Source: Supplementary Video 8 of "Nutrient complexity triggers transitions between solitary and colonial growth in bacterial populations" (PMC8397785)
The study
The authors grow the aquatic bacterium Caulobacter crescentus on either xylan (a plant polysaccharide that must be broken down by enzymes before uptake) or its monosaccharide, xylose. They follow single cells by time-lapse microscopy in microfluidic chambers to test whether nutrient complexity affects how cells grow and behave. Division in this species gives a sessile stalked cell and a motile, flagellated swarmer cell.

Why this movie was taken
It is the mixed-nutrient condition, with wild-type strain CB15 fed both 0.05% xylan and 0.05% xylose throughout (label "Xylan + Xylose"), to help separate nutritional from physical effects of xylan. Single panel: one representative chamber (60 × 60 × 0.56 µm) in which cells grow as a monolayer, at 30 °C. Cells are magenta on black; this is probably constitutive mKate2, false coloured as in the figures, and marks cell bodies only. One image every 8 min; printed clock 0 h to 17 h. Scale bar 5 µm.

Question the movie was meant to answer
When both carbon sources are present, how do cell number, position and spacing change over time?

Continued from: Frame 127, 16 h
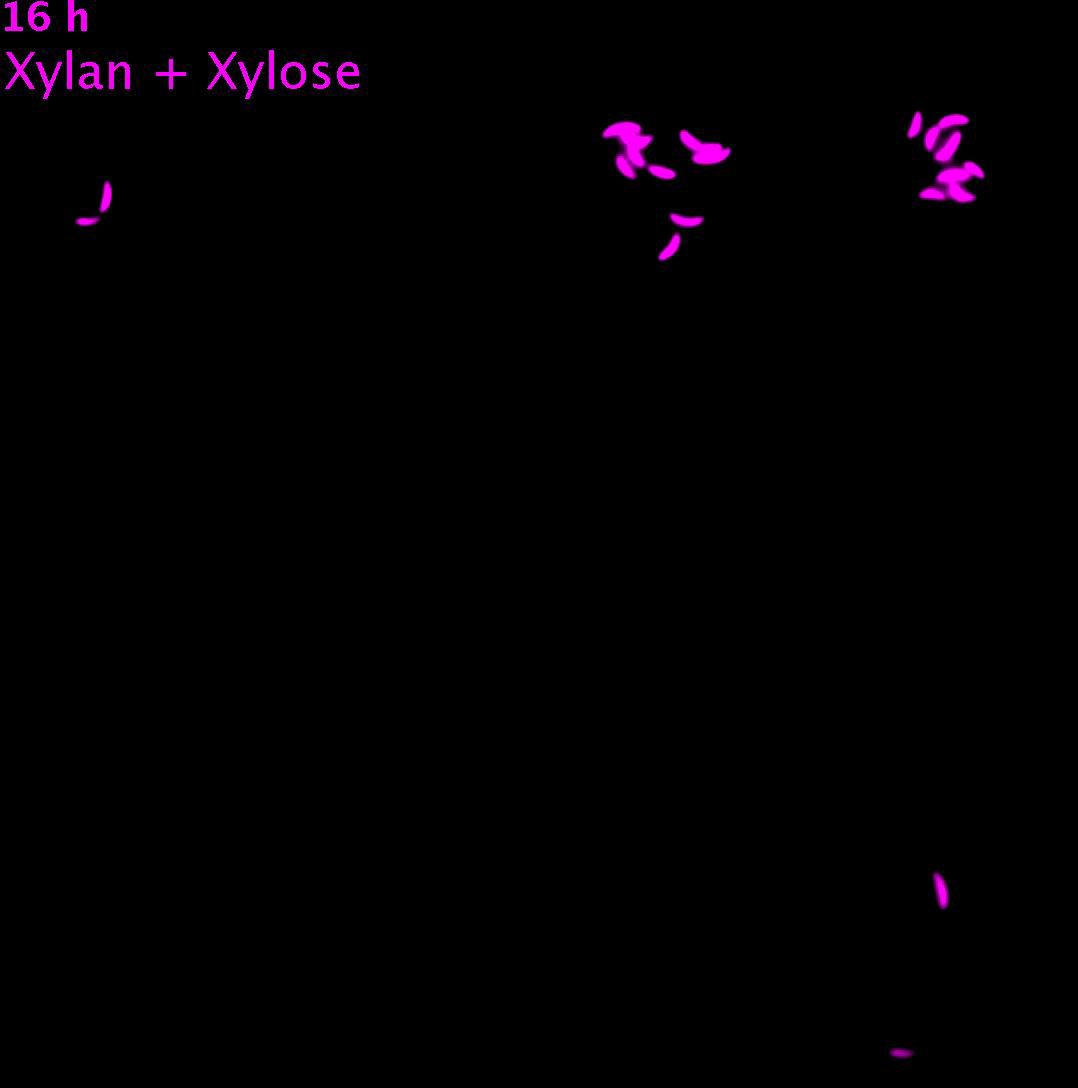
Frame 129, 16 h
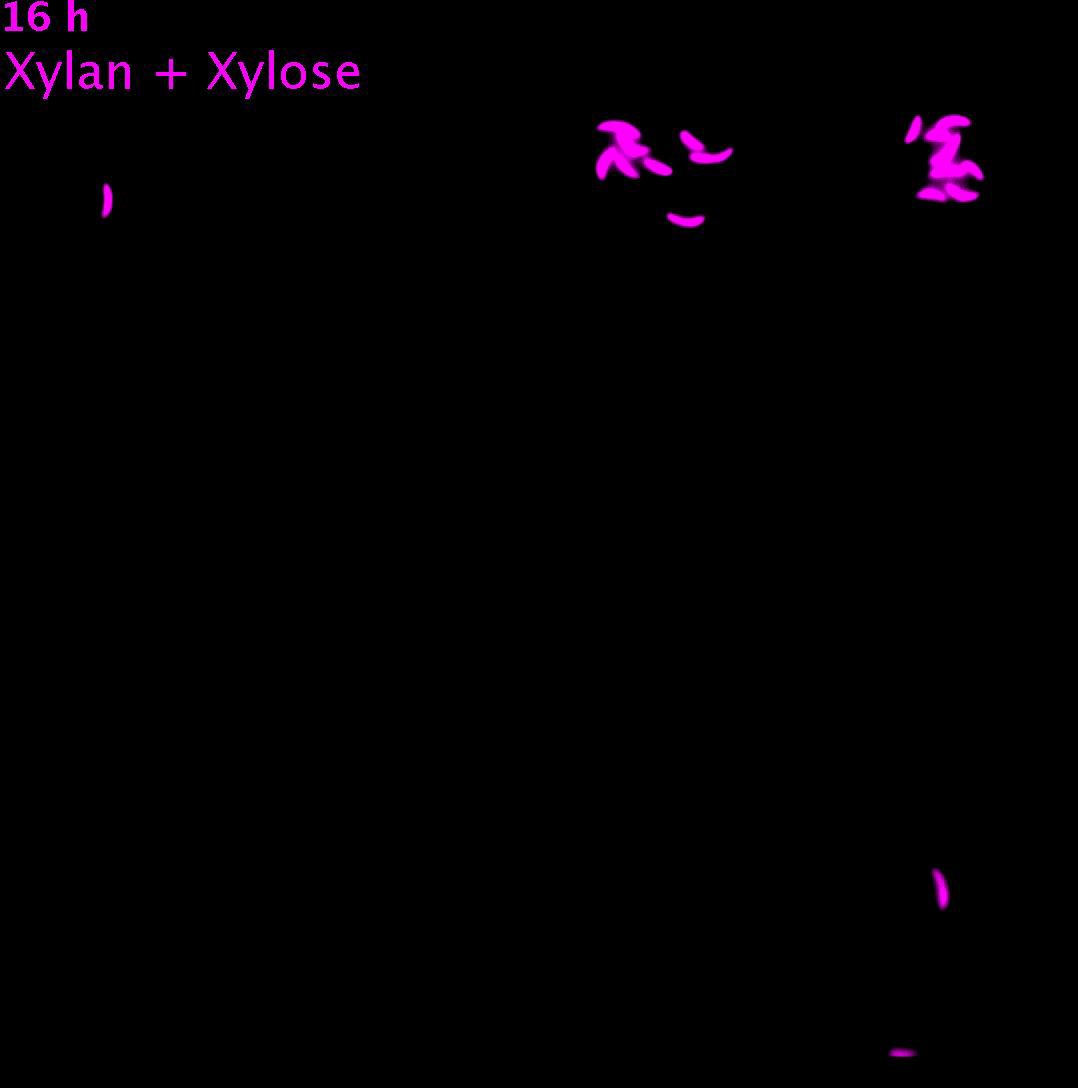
Three newborns that had lingered beside their sisters now leave their places within the same 8-min step, so part of the recent gain in residents was only delayed release. The upper-left daughter goes, the lower half of the divided lower crescent goes, and the body lying against the horizontal cell is no longer there, leaving a single slender crescent with its tilted neighbour. Swarmers finishing separation and starting to swim would explain this. A brief flow pulse could account for the shared timing, although the upper-right family loses no clear member.

In that step the left part of the upper-middle group gains a body, forming a V with the cell below the top crescent. It may be one of the departing swarmers resettling a few cell lengths away, or a tethered neighbour that swung round.

The upper-right family meanwhile closes its gap: its upper cells lengthen and now touch the lower group, so growth and small shifts crowd it. The lower-right mother lengthens slightly. Families thus exchange and lose cells even while one becomes denser.

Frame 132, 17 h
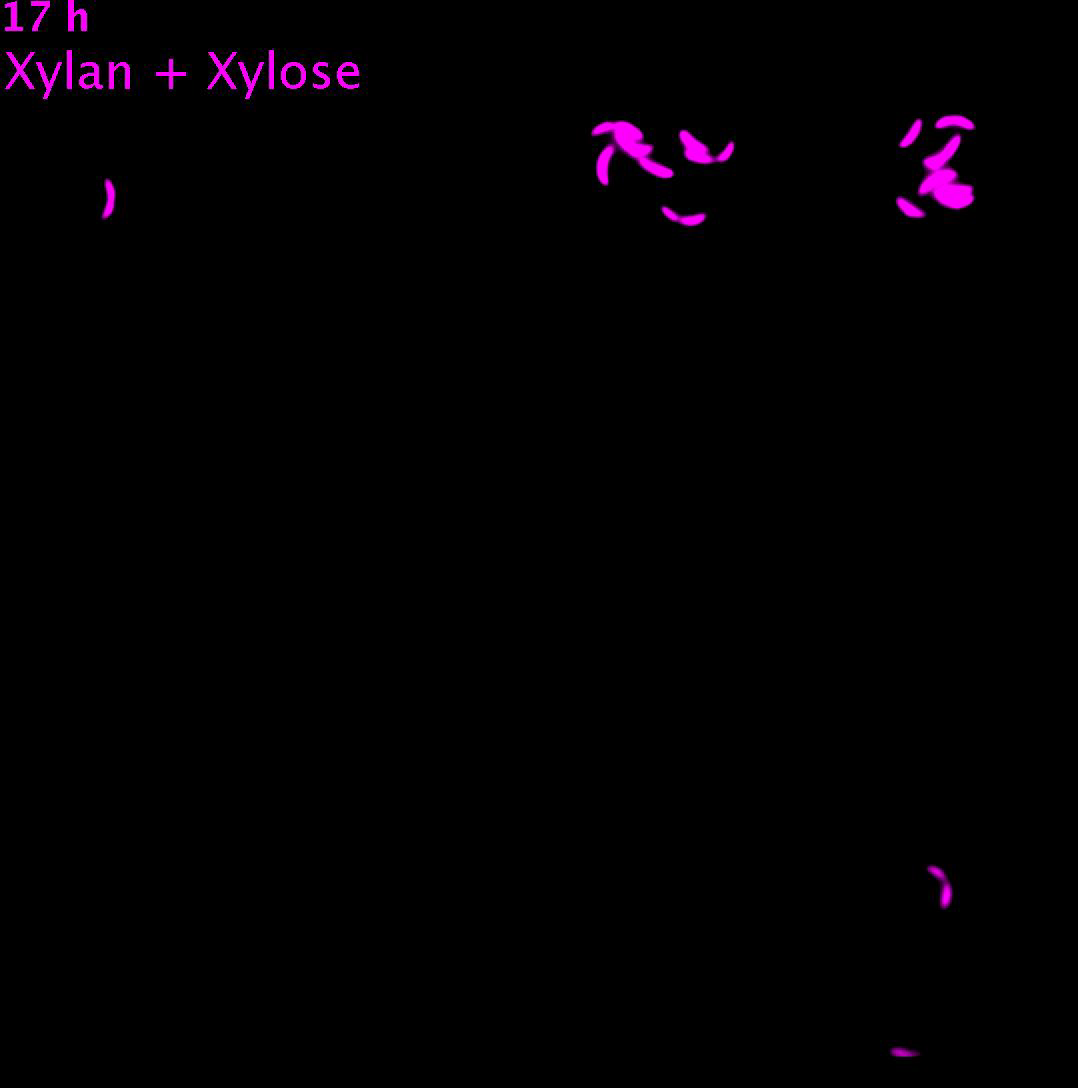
The mixed-sugar population is still growing and shedding cells, and at one site a newcomer seems to replace an older neighbour. In the upper-middle family the V opens within 8 min: the newly arrived outer limb keeps its place, while the body that already lay there disappears. The simplest reading is that the newcomer has settled and the older neighbour left, though the two could have exchanged places. The upper-right family loses the body bridging its top crescent to the cells below. A lone small cell lies between the families in that same frame only, probably a swarmer from one of them.

Those staying keep growing: the settled limb lengthens into the left crescent, and the lower crescent, its slender neighbour above and the lower-right mother develop sharp, angled waists in the last 8-16 min. The upper-left cell lengthens again. At the upper-right, the lower bodies press together, then one swings or breaks away to the left while others pack more tightly.

Residents have risen from about six to perhaps 16-20. Ten or so rapid cycles with every daughter retained would have filled the chamber, so most offspring left. Because xylan was present throughout, its physical presence alone does not enforce clustering; free xylose plausibly permits dispersal, though this movie lacks a xylan-only comparison.

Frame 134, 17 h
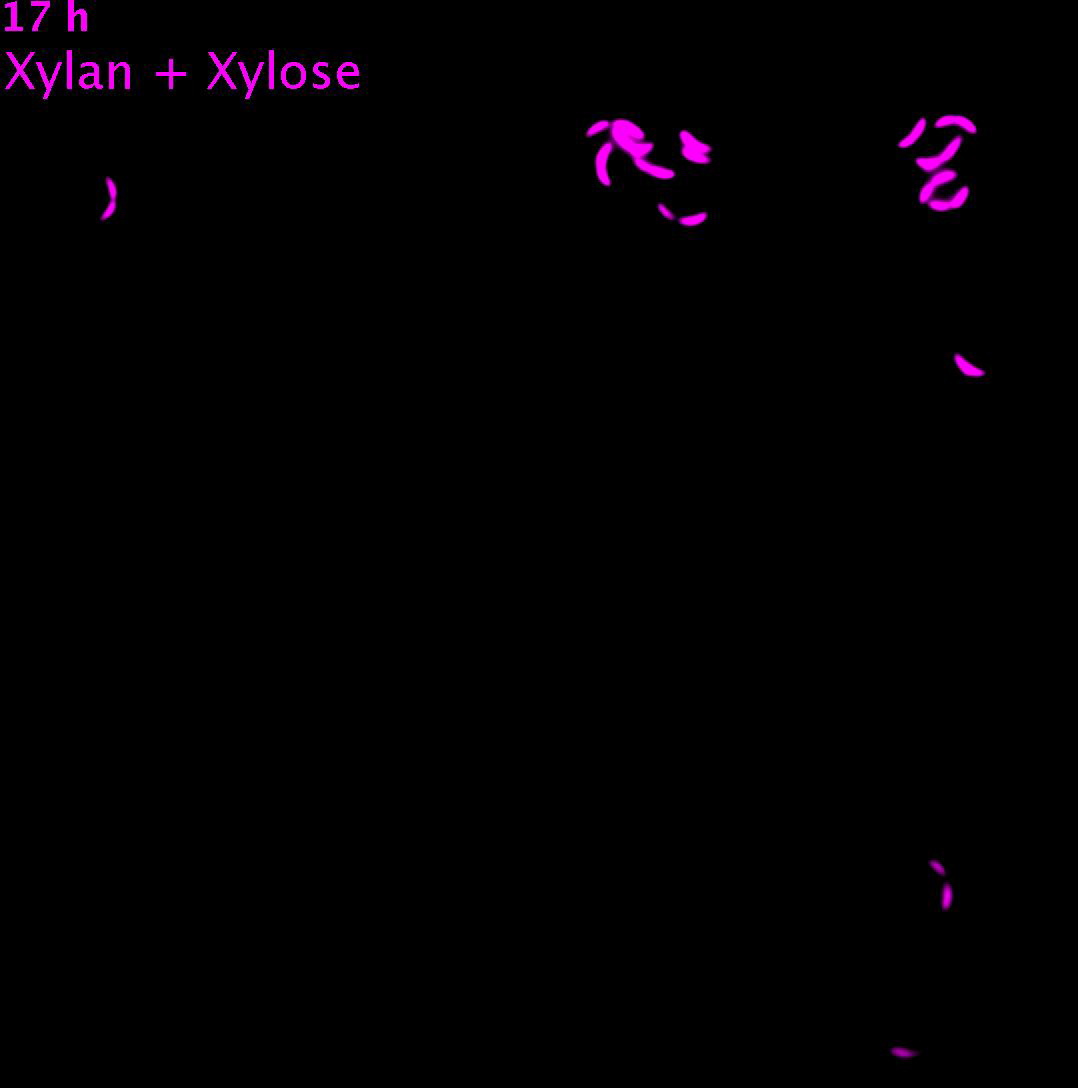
The upper-right family loosens as two bodies leave it within one 8-min step, so the tight packing just noted was brief and did not produce a lasting cluster. The lower-left body and one from the dense lower group go. In that same step a single short, curved cell appears about four body lengths below, probably one of the two resettling. It keeps its place and angle in the next frame, which suggests attachment or trapping rather than free swimming. If it holds, dispersal is also seeding a new site inside the chamber. The lowest remaining cell in that family becomes sharply bent, probably at a division site.

In the upper-middle family, the slender cell's angled half leaves in the second step. The lower crescent's halves and those of the lower-right mother draw apart but linger, while the upper-left cell develops a waist. Growth and release therefore continue together.

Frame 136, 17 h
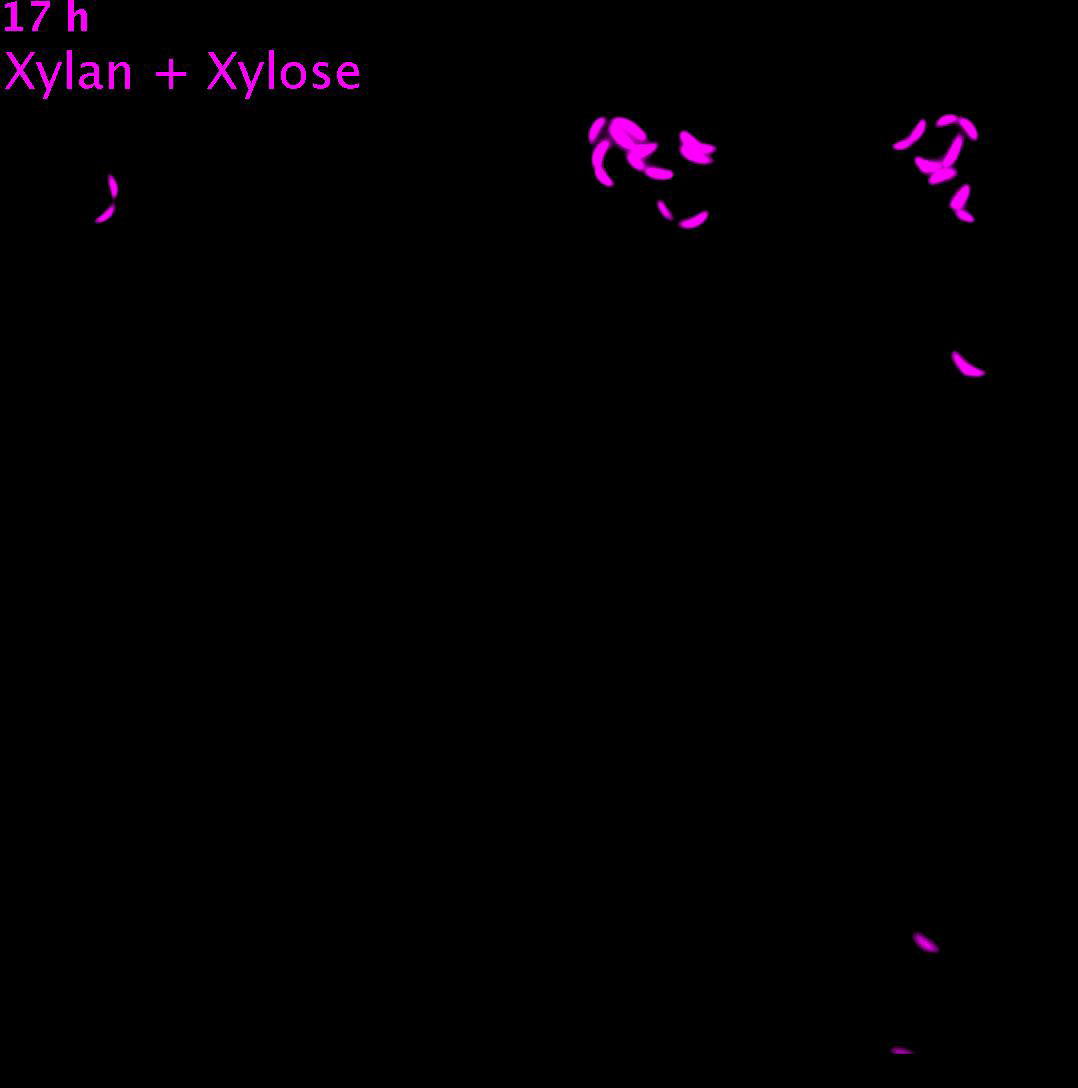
Births outpace departures in these 16 min, as several cells finish constricting while most daughters stay in reach. In the upper-right family, the lowest bent cell, its neighbour above and the central cell separate at their waists in the first 8 min. In the next step one newborn disappears, and what is probably the lowest sister swings to the other side of its partner. The top crescent is now dividing. In the upper-middle family, the long lower-right body of the central group splits, the left crescent lengthens and bends, and the lingering pair below remains.

The newly settled cell keeps its place and lengthens slightly, strengthening the case that dispersal has founded a new site. The lower-right mother's upper half leaves at once, as before, but the body left behind lies over a body length away, then holds still. It may have swung on an unlabelled stalk, or resettled. The upper-left sisters hinge but stay together. Local retention therefore continues alongside release, without compact packing.

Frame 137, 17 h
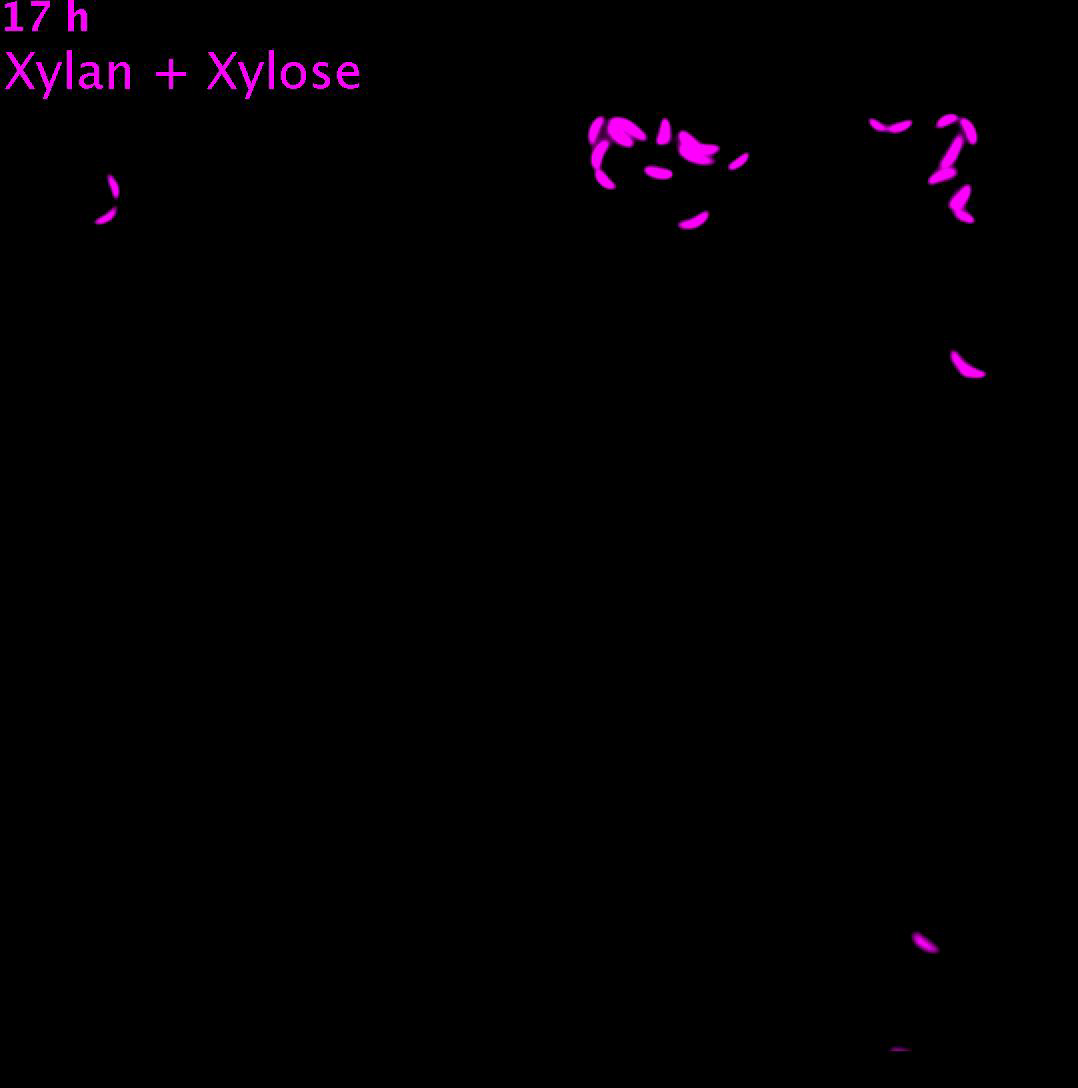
Release again outweighs retention in this step, as both families loosen while the cells that stay continue toward division. In the upper-middle family, the V-shaped body under the thick central pair comes out of place, and an upright body now stands between that pair and the right-hand group. One half of the V probably swung round on a loose tether while the other left. The smaller sister of the lower pair also goes, and a similar-sized cell appears just right of the family. It may be that swarmer resettling, but one frame cannot show attachment.

At the upper-right, the dense lower group loses its left body. The outlying cell to the left shifts and is now sharply waisted, probably the same resident pivoting as it divides. The left crescent, the top crescent and the upper-left sisters separate further at their hinges without dispersing. The newly settled cell again holds its place, slightly longer, which strengthens the case for attachment. With neighbours changing this fast, xylan is not binding cells firmly.

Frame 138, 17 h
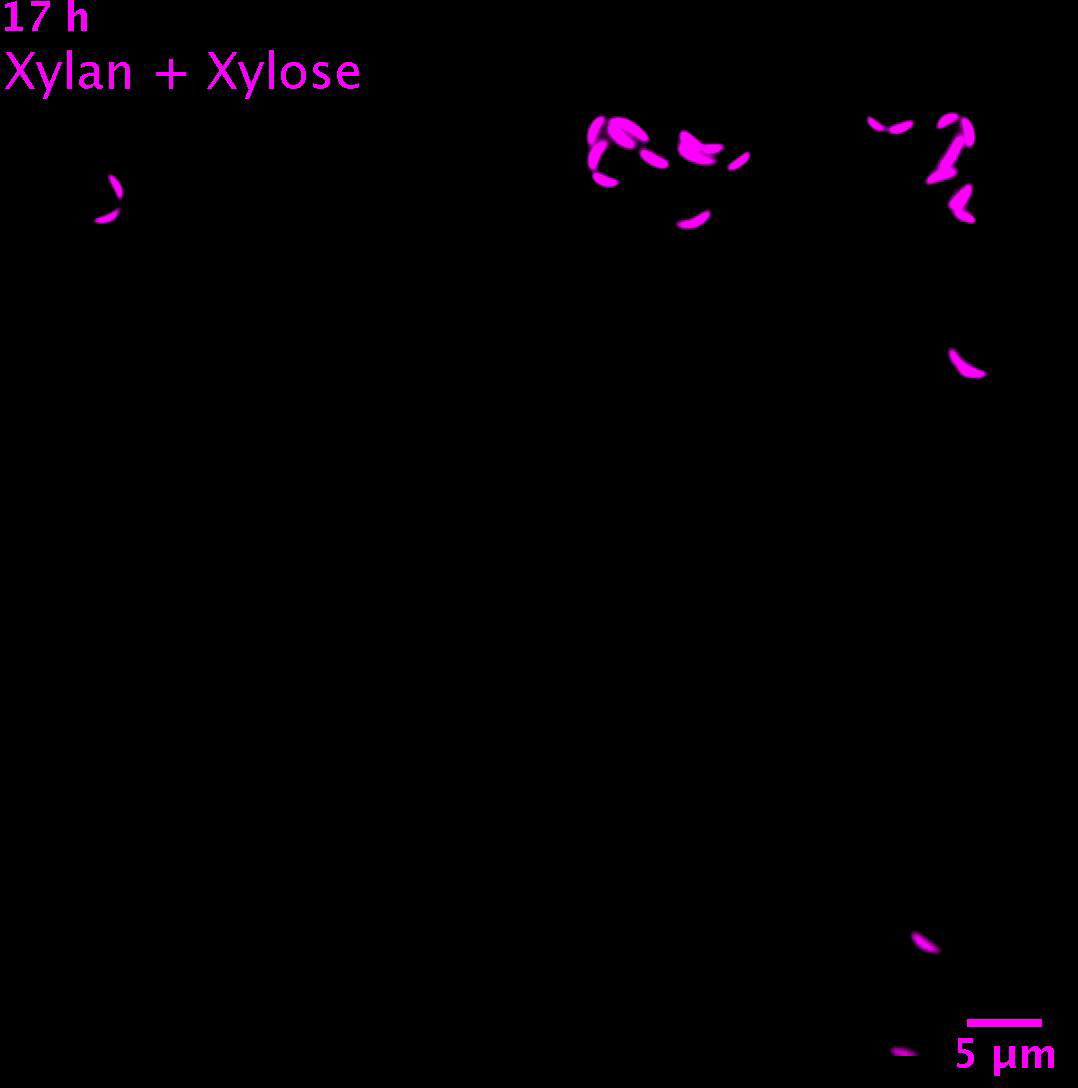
The number of cells hardly changes in this step, because several divisions come close to completion while one cell probably leaves. In the upper-middle family, an upright body and a horizontal one are replaced by a single tilted cell near the central pair, so one probably left and the other swung on a loose tether. The left crescent's lower half hinges outward at its waist, as a daughter does when only a last envelope link holds it, and the central pair begins to part lengthwise.

The small cell at that family's right edge keeps its place. It was therefore not simply passing through, but two frames cannot show that it has settled, since other daughters held still for longer and then left. The waisted outlying cell at the upper-right has nearly split, and the upper-left sisters draw apart but linger. The founder below is longer again, about 3.1 µm against 2.3 µm when it arrived 40 min ago, still growing without close neighbours. The bottom-edge cell's brightening is probably focus. With xylan present, neighbours still rearrange freely, consistent with nutrition rather than gluing setting spacing, though only a xylan-only comparison could show that.

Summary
*Caulobacter* divides into a stalked cell that can hold on by its polar holdfast and a swarmer that can leave, so spacing depends on growth and on what newborns do. About six well-separated cells elongated during the first hour. By 2 h the first divisions had occurred, and most sisters disappeared within one or a few 8-min frames. First rounds took up to about 3 h; later releases mostly came 60-125 min apart, and nearly every daughter was shed through 9 h. In several lineages the same end stayed, as expected of a holdfast-bearing pole.

From about 10 h, one upper-middle daughter stayed and grew, and by 13 h it had divided. The upper-right lineage began retaining cells at 13-14 h. From 15 to 17 h both families gained, lost and rearranged cells within single frames, while isolated mothers kept shedding. One cell settled 8-10 µm from its nearest neighbours and grew from 2.3 to 3.1 µm in 40 min. About 20-24 bodies were visible at the end, some still joined in dividing pairs.

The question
The movie answers it for this chamber. Visible bodies stay near six through 9 h, then rise to roughly 20-24 by 17 h, far fewer than if every daughter had stayed. Spacing remains many cell lengths until about 10-11 h. Afterwards two loose, changing families form (15, 16 and 17 h), while most of the chamber stays empty.

Whether nutrition or physical xylan sets spacing is partly answered. Early dispersal (2-9 h) and later loosening show that xylan's presence does not force cells to cluster. The paper's single-sugar movies supply a comparison. On xylan alone (Supplementary Video 1), one central founder becomes a compact colony of well over 60 cells in the same time. On xylose alone (Video 2), five cells become about seven and stay spread out. The mixed chamber lies much nearer the xylose one, as expected if free xylose permits dispersal, although its families are larger. Each is one representative chamber, and focus limits counting near the bottom.

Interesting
Retention starts late and only in some lineages, although all share the medium. The xylose-only chamber also keeps a few neighbours from about 10 h, so xylan is not needed for this. In flow chambers, newborns whose pili already grip the surface before separation tend to stay and others wash out (PMC6581867), so chance contact near the mother could start a family. Surface conditioning, an inherited adhesive state or trapping are alternatives. Timing and patchiness are clear; the cause is not. Labelling holdfasts and pili, comparing mutants and reseeding retained cells would separate these.

Sisters sometimes stay hinged for 20-55 min, and one daughter lingered for about an hour before leaving, while others vanish within 8 min. Delay could reflect slow envelope separation, whose last step depends on FtsEX (PMC5607218), or late flagellar activation. I am confident of the variation, less so of the mechanism. Membrane and flagellin labels imaged every few seconds, with motility mutants, would test it.

Neighbours often swing abruptly between frames. In the paper's fast xylose movie (Video 7), dividing crescents spin about one point roughly once a second, probably tethered at one pole and driven by the daughter's flagellum. A single-step change of angle therefore need not mean a push or a flow pulse. Several newborns also left in the same 8-min step at 16 h, but across some 40 releases that I could time, different lineages coincided six times, about as often as chance predicts. Shared flow pulses are not needed, though so few events cannot exclude them. Tracer beads and more chambers would show whether departures follow flow.

